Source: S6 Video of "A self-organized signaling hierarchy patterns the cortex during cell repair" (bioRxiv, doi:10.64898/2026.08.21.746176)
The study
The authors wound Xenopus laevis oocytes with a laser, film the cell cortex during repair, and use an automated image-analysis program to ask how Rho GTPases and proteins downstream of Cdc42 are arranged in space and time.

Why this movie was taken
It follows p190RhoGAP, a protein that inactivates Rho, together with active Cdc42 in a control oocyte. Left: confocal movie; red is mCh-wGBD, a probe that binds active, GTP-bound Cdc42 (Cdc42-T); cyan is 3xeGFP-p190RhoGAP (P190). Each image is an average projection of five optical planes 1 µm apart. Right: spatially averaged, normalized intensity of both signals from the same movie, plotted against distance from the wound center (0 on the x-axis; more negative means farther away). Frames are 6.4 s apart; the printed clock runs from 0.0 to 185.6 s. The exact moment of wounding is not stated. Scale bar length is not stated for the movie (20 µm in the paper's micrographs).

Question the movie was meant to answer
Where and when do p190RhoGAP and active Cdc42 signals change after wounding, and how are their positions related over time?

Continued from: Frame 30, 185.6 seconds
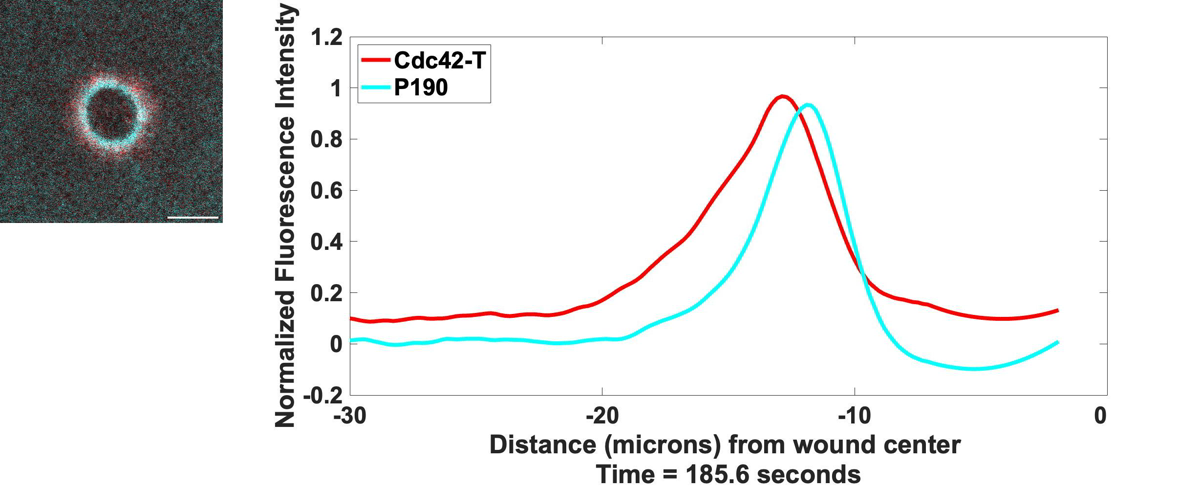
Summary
The Xenopus oocyte repairs a wound in its cortex by activating Cdc42 in a ring and drawing that ring inward. In earlier work this zone surrounds active Rho (PMC6910828), and together they organize a contractile actomyosin ring. p190RhoGAP inactivates Rho, so its position suggests where Rho may be restrained.

Wounding probably fell between 12.8 and 19.2 s. By 25.6 s both signals formed a central patch, probably plugging material in part. A Cdc42-GTP ring began to rise about 20 µm out at 38 to 45 s and was clear by 51.2 s; p190RhoGAP was detectable there from 57.6 s and clear by 70.4 s. Cdc42-GTP levelled off near 0.9 by 96.0 s, while p190RhoGAP kept accumulating until about 128 s. Steady closure was evident by 115.2 s, at about 4 to 6 µm per minute. During closure p190RhoGAP narrowed and shifted inward. At 185.6 s the ring was still closing, with peaks at 12.9 µm (Cdc42-GTP) and 11.9 µm (p190RhoGAP), and the central patch had faded.

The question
The movie answers this clearly for this one oocyte. Both signals rise first in the center (25.6 s), but in the ring Cdc42-GTP comes first and p190RhoGAP follows 10 to 20 s later at nearly the same radius. The peaks are level at 96.0 s, then p190RhoGAP moves inside: by about 0.7 µm at 128.0 and 153.6 s, and 1 µm at 185.6 s. Its inner flank leads by only about 0.5 µm at half height from 140.8 s on. The zones always overlap heavily, and Cdc42-GTP extends farther outward.

Why they are arranged this way is not answered. Rho, actin and GAP activity are not shown, nothing is perturbed, and normalized heights do not compare protein amounts.

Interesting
1. p190RhoGAP lacks the long outer tail of Cdc42-GTP (128.0 to 185.6 s), so active Cdc42 alone probably does not set its position. In companion movies from this study, cortactin and Arp2/3 also form narrow bands whose peaks end about 0.5 to 1 µm inside the Cdc42-GTP peak, so p190RhoGAP may follow branched actin; in mammalian cells, cortactin is needed to bring p190RhoGAP to lamellipodia (PMC9840978). In a companion movie of active Rho, its peak lies about 3 µm inside that of Cdc42-GTP, so p190RhoGAP would sit at Rho's outer, trailing edge, where Rho is preferentially inactivated (PMC6910828). Confidence: high for the pattern, low for the cause. Test: image cortactin and Rho alongside it, and deplete cortactin or inhibit Arp2/3.

2. The summed ring signal of p190RhoGAP grows until about 128 to 141 s and then falls slowly, by 10% or more by 185.6 s, although its peak brightens. Total Cdc42-GTP falls by a similar fraction. A GAP pool that is largely retained may be compacted by contraction, or loss may slightly exceed gain. Confidence: moderate; bleaching, background and a field-wide brightening after 160 s matter. Test: photoconvert or bleach ring p190RhoGAP, and block myosin-2.

3. p190RhoGAP inside the ring falls below the distant cortex (from 153.6 s), while the Cdc42 probe does not. The enclosed area may lack p190RhoGAP binding sites, but cortactin, cofilin, Arp2/3 and active Rho signals show similar dips in companion movies, so a general loss of cortex or cytoplasm in the focal planes is as likely. Confidence: low. Test: image free eGFP and a membrane marker there.

